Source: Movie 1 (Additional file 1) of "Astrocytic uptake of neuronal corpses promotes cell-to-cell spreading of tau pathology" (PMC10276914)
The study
The authors use human iPSC-derived astrocytes and neurons to ask what astrocytes do with aggregated tau and dead neurons, and whether this matters for neighbouring cells.

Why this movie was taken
It is part of the live imaging of astrocytes loaded with tau. Cultured astrocytes were given 200 nM sonicated synthetic tau fibrils labelled with Cy3 for 3 days, then washed before recording (37 °C, 5% CO2, Nikon Biostation). Single panel, greyscale, Cy3 channel only, 20x objective: bright signal reports Cy3-labelled tau. There is no membrane or nuclear marker, so cell outlines are not labelled. The printed clock runs from 6 h 20 min (round 39 of 252) to 11 h 40 min (round 71). Rounds are 10 min apart; 17 frames over this span means about 20 min per frame. Scale bar 10 µm, bottom left. The printed sample name, "PF555 + tbi", is not explained in the paper.

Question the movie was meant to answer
How does the Cy3-tau signal behave over time, where is it, and does its position change within or between cells?

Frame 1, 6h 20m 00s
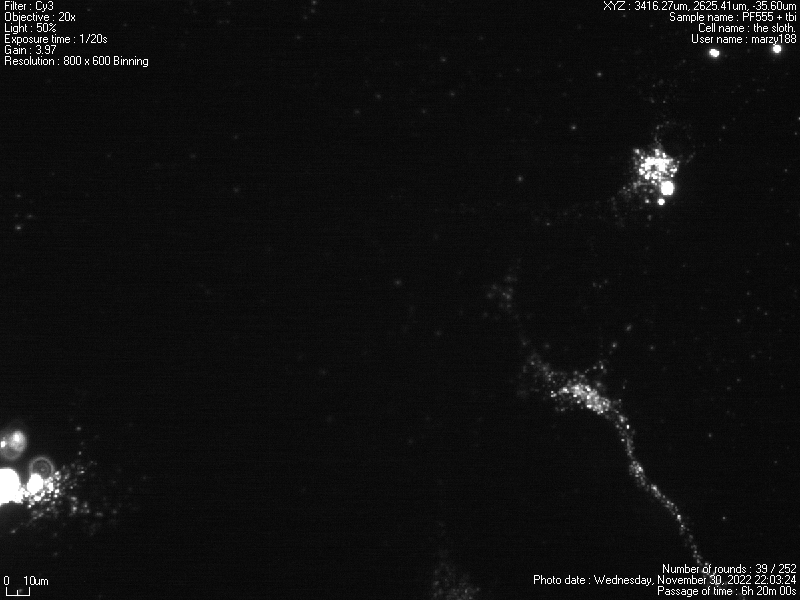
These human astrocytes have spent 3 days taking up Cy3-tau fibrils and, now that free fibrils have been washed away, are handling what they ingested. In related work, human astrocytes store fibrils as perinuclear inclusions and degrade them little over 12 days (PMC10898102); vesicles may be carried along microtubules, fused, exocytosed or passed to a neighbour. The recording asks which of these happens; Cy3 reports the label's position, not whether the tau is still fibrillar or the vesicle acidic.

Six hours into recording, the astrocytes hold tau as many separate puncta, probably endolysosomes, rather than as a diffuse cytosolic pool. One cell, upper right, concentrates it in a tight cluster with two larger deposits; the cluster abuts a dark oval about 15 µm across, faintly rimmed by puncta and probably its nucleus. The elongated cell below has loaded its presumed cell body, a loose upper arm and a long, thin lower process, where puncta line up as they would along a microtubule track. The cell at the left edge carries a fan of puncta next to very large, saturated masses, which could be merged tau stores or dead-cell material; the ring beside them is probably defocus. A fourth cell pushes a triangular, punctate edge in at the bottom. Sparse dim dots elsewhere could be fibrils stuck to the dish or vesicles in lightly loaded, unseen cells.

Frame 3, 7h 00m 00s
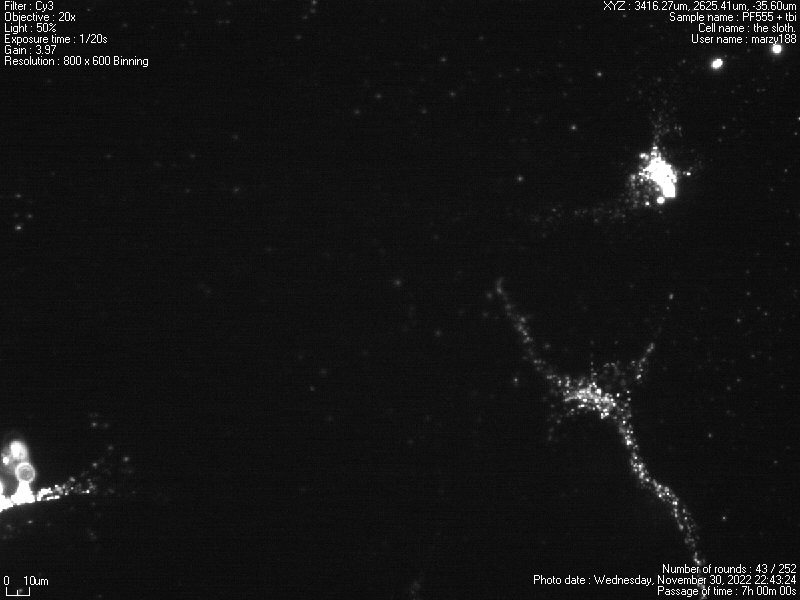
The astrocytes keep their tau in mobile vesicles and redistribute it as they change shape, within 40 minutes. The elongated cell gathers its loose upper arm into a file about 50 µm long and fills a shorter branch toward the upper cell. The arm already held tau at 6 h 20 min; it narrows by about a quarter while its signal rises only modestly, so the process probably thinned around its vesicles, with some new delivery. The branch was only sparsely marked before.

The upper cell changes less than it appears to: its store looks merged because the whole field is about a third brighter, while its spread is nearly unchanged. Its largest deposit does move against the cluster.

The left-edge cell draws its fan of puncta into a band with a smooth, concave lower border, probably a cell edge under tension. Its ring shrinks from about 11 to 9 µm and brightens, as a bright round body coming into focus would, so a rim-labelled vacuole is less likely.

The bottom cell withdraws nearly all its punctate edge, leaving only a thin, faint file, so it too is moving or retracting.

Most sparse background dots stay fixed, favouring fibrils stuck to the dish. No transfer between cells is visible.

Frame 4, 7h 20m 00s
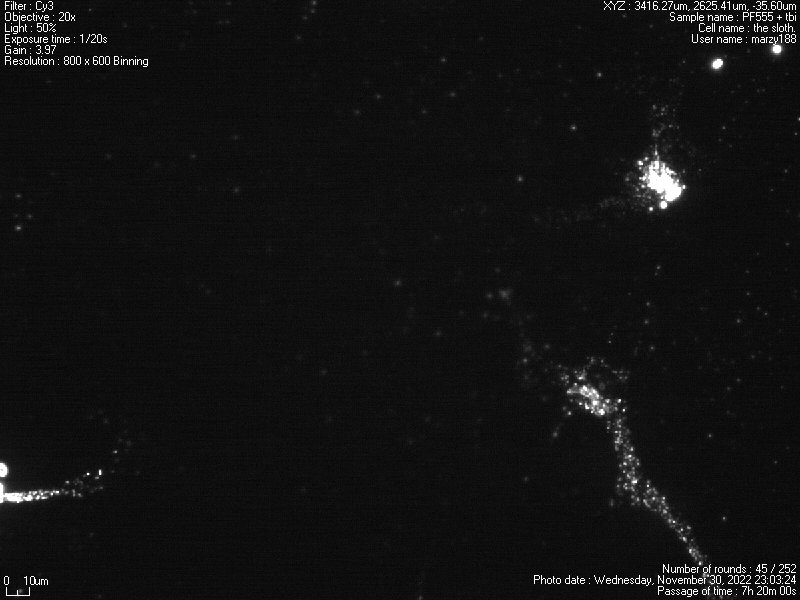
The astrocytes shift their tau distribution within 20 minutes, so a sharply filed arm is a temporary state. The elongated cell disperses the long arm rather than emptying it: the arm loses perhaps a third to a half of its signal, and what remains spreads into dim, scattered puncta over about twice the width. The base of the branch toward the upper cell does empty, leaving a few isolated puncta along its route. The cell's central cluster looks more compact and the lower process broadens from about 5 to 7 µm, so some vesicles probably moved inward by retraction or dynein-driven return, while a spreading or defocused arm explains much of the rest.

The left-edge cell moves its large masses roughly 10 µm or more out of view, while the outer end of its punctate band stays nearly in place. This suggests the cell body is pulling away and stretching a process behind it, with smaller vesicles lined up inside; fixed background dots rule out stage drift.

The upper cell keeps its compact store, now rounder. The branch emptied without a visible gain there attributable to transfer.

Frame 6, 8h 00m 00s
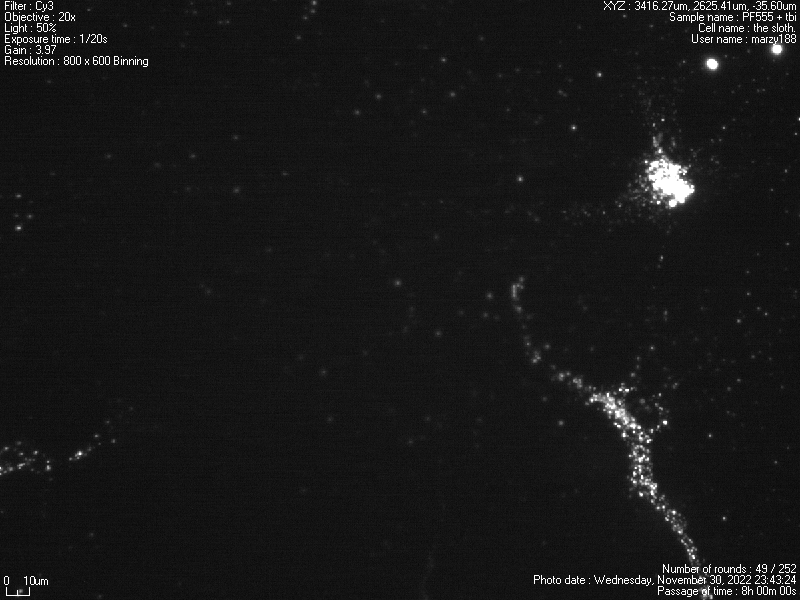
The elongated astrocyte appears to be moving its cell body down toward its lower process, drawing its tau store along and leaving a thin trailing arm behind. A dark oval beside the main cluster, rimmed by puncta and probably the nucleus, shifts about 20 µm obliquely that way over 40 minutes, and the cluster stretches out with it. The upper arm stays dim and loosely filled at first, then within the last 20 minutes becomes a sharp file of puncta ending in a hook near its old tip. Its signal about doubles even allowing for a brighter field, so vesicles were probably carried outward as a broad, thin process narrowed and gathered them.

The left-edge cell continues to withdraw: its large masses are gone and its band is sparse and broken. The band reaches as far into the field as before, but the whole of it swings about 15 µm sideways along the edge, so it is a flexible process or moving cell margin rather than a fibre fixed at its outer end.

The upper cell keeps its store without clear change. No tau visibly crosses between cells.

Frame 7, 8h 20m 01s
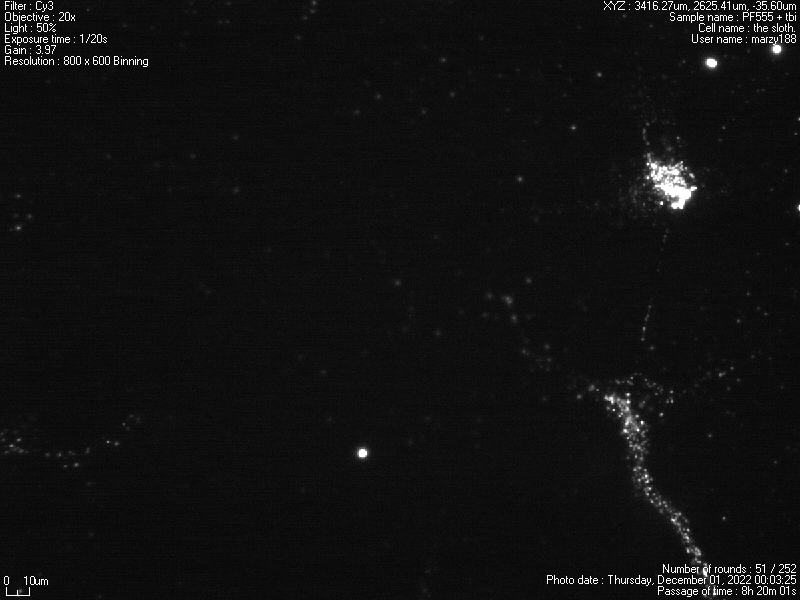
The elongated astrocyte is redistributing tau among its processes again, and its net downward movement has nearly paused. The arm that held a sharp file at 8 h 00 min is reduced to a few dim, blurred puncta, so its vesicles dispersed, returned inward or rose out of focus. Meanwhile puncta form an arch over the dark oval, strengthening its reading as a nucleus surrounded by endolysosomes, and a new sparse file, about 30 µm long, runs outward on the opposite side.

A thin, nearly straight, broken row of puncta now reaches about 45 µm from below the upper cell toward the elongated one, where only isolated dots lay before. Because dots already marked this route, the slender process probably existed and is now carrying more vesicles. Its owner, direction of transport and any contact are unresolved; a gap remains, so transfer is not shown.

The upper cell's store shows more distinct puncta only because the whole field is about 30% dimmer; its area and spread do not change measurably.

A saturated round body appears abruptly in the open area, probably drifting debris rather than tau released by a cell.

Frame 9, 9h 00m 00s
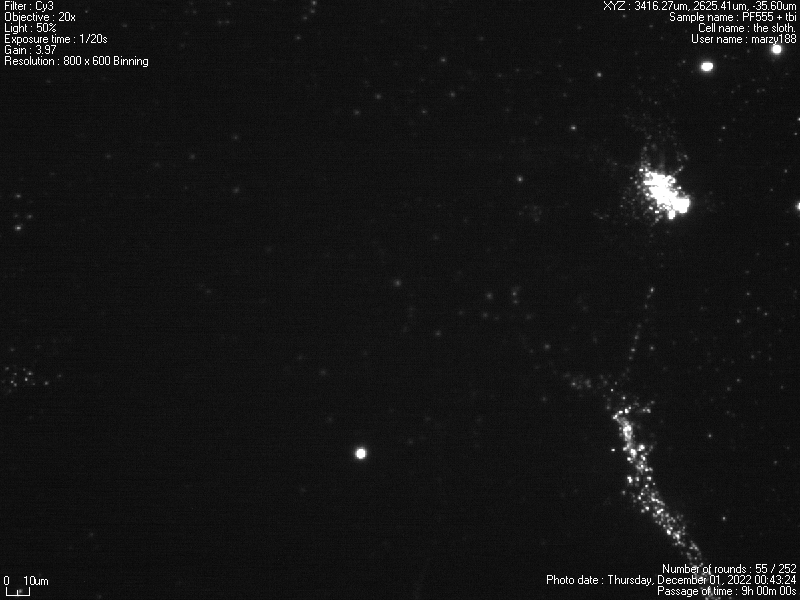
The thin process between the two loaded astrocytes now visibly joins the elongated one. By 8 h 40 min its file of puncta runs into the top of that cell, closing the lower gap, while its upper end recedes from the upper cell by about 25 µm by 9 h 00 min. Either the elongated cell owns the process and is retracting it, or vesicles are travelling toward it along a bridge. Only faint dots remain on the upper side, so tau transfer is still unproven.

The elongated cell resumes a slight downward shift, losing the perinuclear arch and most of the opposite file. Its lower process broadens from about 6 to 9 µm and holds larger, brighter clumps, through vesicle clustering, fusion or better focus. The upper cell's store stays much the same once the brighter field is allowed for.

The left-edge cell withdraws its punctate band's outer end by more than 30 µm, faster in the second half, while the band sweeps a further 30 µm sideways along the field edge. The cell is therefore moving obliquely and any anchorage of the process has probably released.

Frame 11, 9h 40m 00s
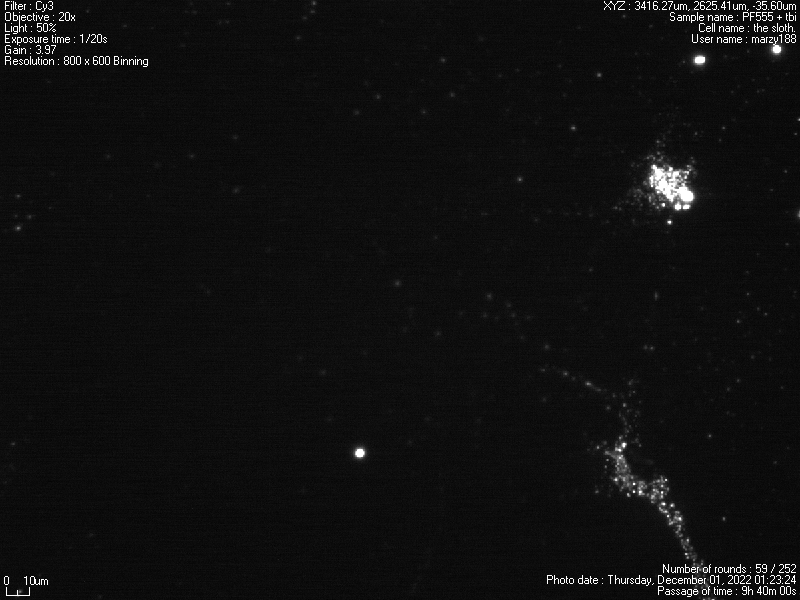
The two loaded astrocytes lose their visible tau-bearing connection. At 9 h 20 min its file straightens and its upper end lies about 10 µm nearer the upper cell. By 9 h 40 min only isolated puncta remain, so the process probably retracted, emptied or left focus. This brief upward advance argues against the steady retraction or one-way traffic suggested at 9 h 00 min. Ownership and transfer remain unresolved.

The elongated cell shifts the upper end of its main tau store down by a further 10-15 µm, leaving sparse puncta behind. Its side arm turns from a loose patch into a thin file, consistent with a narrowing trailing process. Puncta bend around a dark hollow, possibly the nucleus, as the lower process thins.

The upper cell's saturated mass resolves into many puncta beside a few larger deposits because the field has dimmed by about a quarter; the store itself keeps its area and spread. The dimmer view does show that it is still many compartments, not one fused mass. One small deposit sits a few micrometres apart from the rest.

The left-edge cell has all but left by 9 h 20 min; only one or two of its puncta linger at the field edge.

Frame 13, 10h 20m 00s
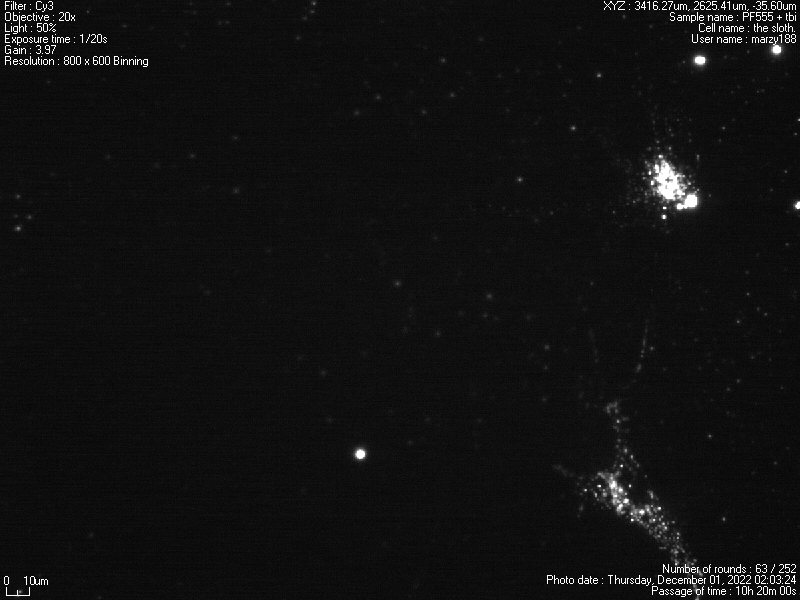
The elongated astrocyte gives up its old side arm and rebuilds its tau-bearing branches. By 10 h 00 min the arm's file has broken into loose, dim puncta, a few new ones dot a route toward the upper cell, and a new loose process, almost 30 µm long, spreads sideways from the cell lower down, level with the main store; it shortens to about 20 µm by 10 h 20 min. Two faint, fine lines then diverge above the cell, the clearer about 30 µm long. They could be new thin branches carrying small vesicles, or retraction fibres left as the cell body pulls away. The clearer line still stops about 45 µm short of the upper cell's store, so no transfer is shown.

The main store moves down another 10-15 µm, leaving a stalk of puncta behind it. The lower process more than doubles in width, from about 6 to 14 µm, and its file disperses, mostly by 10 h 00 min, so the cell body is probably advancing or spreading into it. The dark hollow persists, supporting a nucleus.

The upper cell keeps its store about equally packed; its large deposits sit slightly farther from the cluster.

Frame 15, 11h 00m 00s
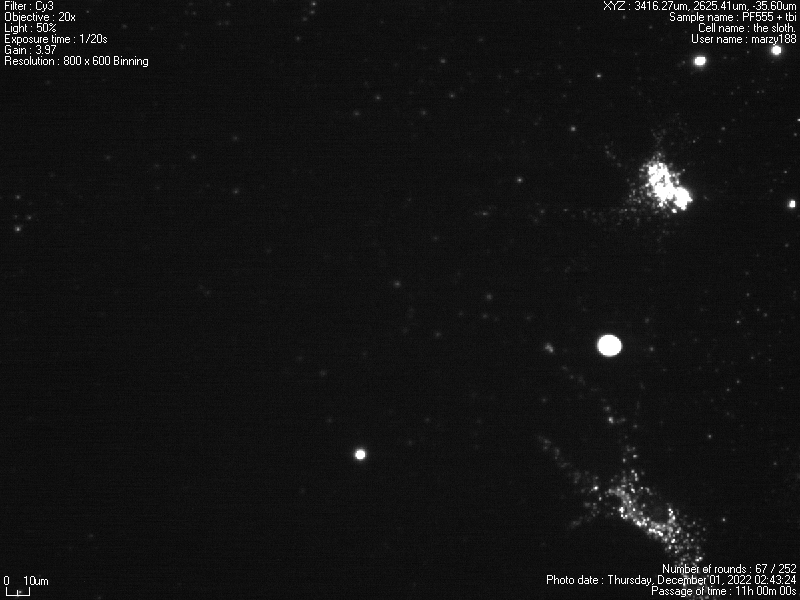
Both loaded astrocytes send tau back into sparse outer files while keeping their main stores, so perinuclear cargo still exchanges with the periphery. By 10 h 40 min the elongated cell has replaced its clearer fine line with fewer, coarser puncta, and by 11 h 00 min little remains there. A different route, about 40 µm long, is now dotted to its left. The side process level with the store lengthens from about 20 to 30 µm, while another, nearly 30 µm long and pointing down and away from it, appears by 10 h 40 min and has shortened by 11 h 00 min. Vesicles may have moved into existing thin processes or new ones may have grown; such rapid renewal fits active branches better than passive retraction fibres. The new upper file ends at a previously fixed dot that is now brighter and larger, through overlap, contact or vesicle arrival.

The upper cell draws its large deposits against the cluster, yet extends a sparse sideways file, mostly in the last 20 minutes.

The 10 µm saturated body appears abruptly between the cells without matching loss from either store, so it is probably floating debris or a dead cell. No transfer is visible.

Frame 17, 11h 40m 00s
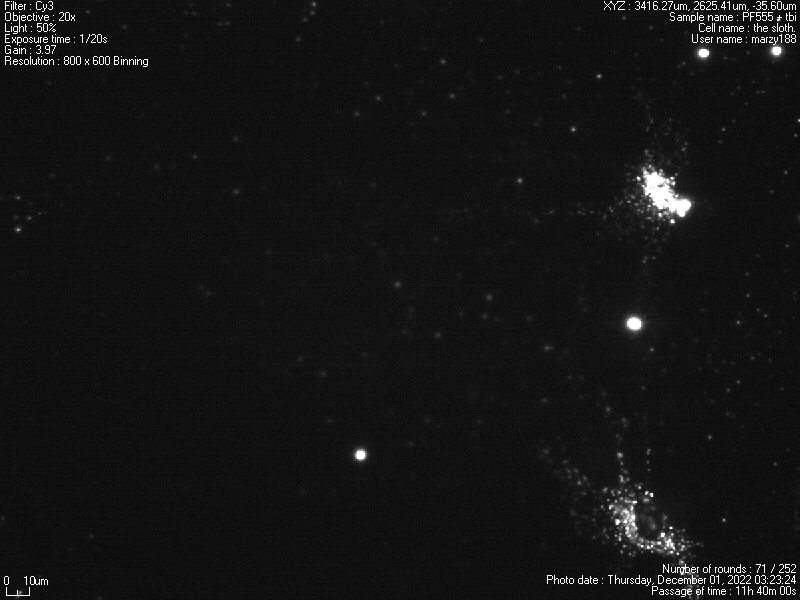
The upper astrocyte spreads tau-bearing vesicles into thin processes while keeping its dense store and large deposits. Its sideways file fades, then returns as a thinner row about 40 µm long, and a thin file above and one below are present by 11 h 40 min; other puncta above outline a dark oval beside the store, probably the nucleus. Small vesicles therefore probably travel on radial microtubules or enter extending branches, while the bulk stays near the nucleus.

The elongated astrocyte spreads out by 11 h 20 min, already ringing a clear dark oval, about 10 by 15 µm, with puncta; the ring persists at 11 h 40 min. This strengthens its reading as a nucleus ringed by endolysosomes; cell flattening may contribute. The dot on its upper route dims by 11 h 20 min while the file still runs past it, and the file is mostly gone by 11 h 40 min, suggesting vesicles briefly overlapped a fixed spot. The side arm fades, then partly refills diffusely; a process below it extends at 11 h 20 min and is gone 20 minutes later.

The saturated body persists but shifts and shrinks from about 10 to 7 µm, perhaps settling into focus. The upper cell's new lower file stops about 20 µm short of it, so neither uptake nor intercellular transfer is shown.

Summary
Human astrocytes are known to store ingested tau fibrils as perinuclear inclusions and degrade them slowly (PMC10898102). Here, Cy3-tau stayed in discrete puncta, probably endolysosomes, throughout the recorded hours. The cells kept dense central stores while thin processes filled, thinned out and refilled within 20-40 minutes, through vesicle transport, changing cell shape or both.

The elongated astrocyte gathered its upper arm into a file at 7 h 00 min, dispersed it by 7 h 20-7 h 40 min and sharpened it again at 8 h 00 min. Its store shifted roughly 55 µm downward over the movie, probably by migration, and ringed a presumed nucleus from 11 h 20 min. The upper cell moved only about 10 µm and kept a store of nearly constant area and spread; its apparent packing and loosening follow changes in whole-field brightness. The left-edge cell stretched, swept sideways and had almost left by 9 h 20 min; a bottom-edge cell withdrew by 7 h 00 min. Puncta recurred along a thin route between the two remaining cells, most continuously at 8 h 20-9 h 00 min.

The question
Partly. The movie clearly shows that Cy3-tau is punctate, concentrated in presumed cell bodies, and repositioned repeatedly: compare 6 h 20, 7 h 20, 9 h 00 and 11 h 40 min. It also travels with the moving elongated cell. It does not show transfer between cells, although related human astrocytes pass tau through tunnelling nanotubes (PMC10898102). The best candidate, the row at 8 h 20-9 h 00 min, joined the elongated cell but was not seen delivering a punctum to the other one. Without membrane labels, and with 20-minute sampling, process ownership and the path of single vesicles stay unresolved. Saturated stores and fluctuating brightness also prevent measurement of tau loss, and Cy3 cannot tell intact from degraded tau.

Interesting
1. The astrocytes left little visible tau in the ground they vacated: none above background at the left edge by 10 h 20 min, and about 2-3% of the starting signal, including background, at the elongated cell's first position by 11 h 40 min. They may retain cargo strongly while moving. Moderately sure, though dim or soluble release would be missed. Test: track a membrane dye alongside tau and assay tau in the medium.

2. Puncta mark the same narrow route between the two cells in nearly every frame, even as the elongated cell moves away, and nearby cell-free areas show no such moving puncta. A lasting thin process or nanotube may be used intermittently, rather than many new branches growing. The recurrence is clear, its structure uncertain. Test: fast imaging with membrane and actin labels, and two differently labelled tau populations.

3. The upper cell's deposits, a few micrometres across, persist and move with its small puncta. They may be slowly degraded phagosomes or engulfed debris; attachment outside the cell is possible. Moderately sure they are cell-associated, unsure they are internal. Test: quench external label, add pH and LAMP1 reporters, then examine by correlative electron microscopy.

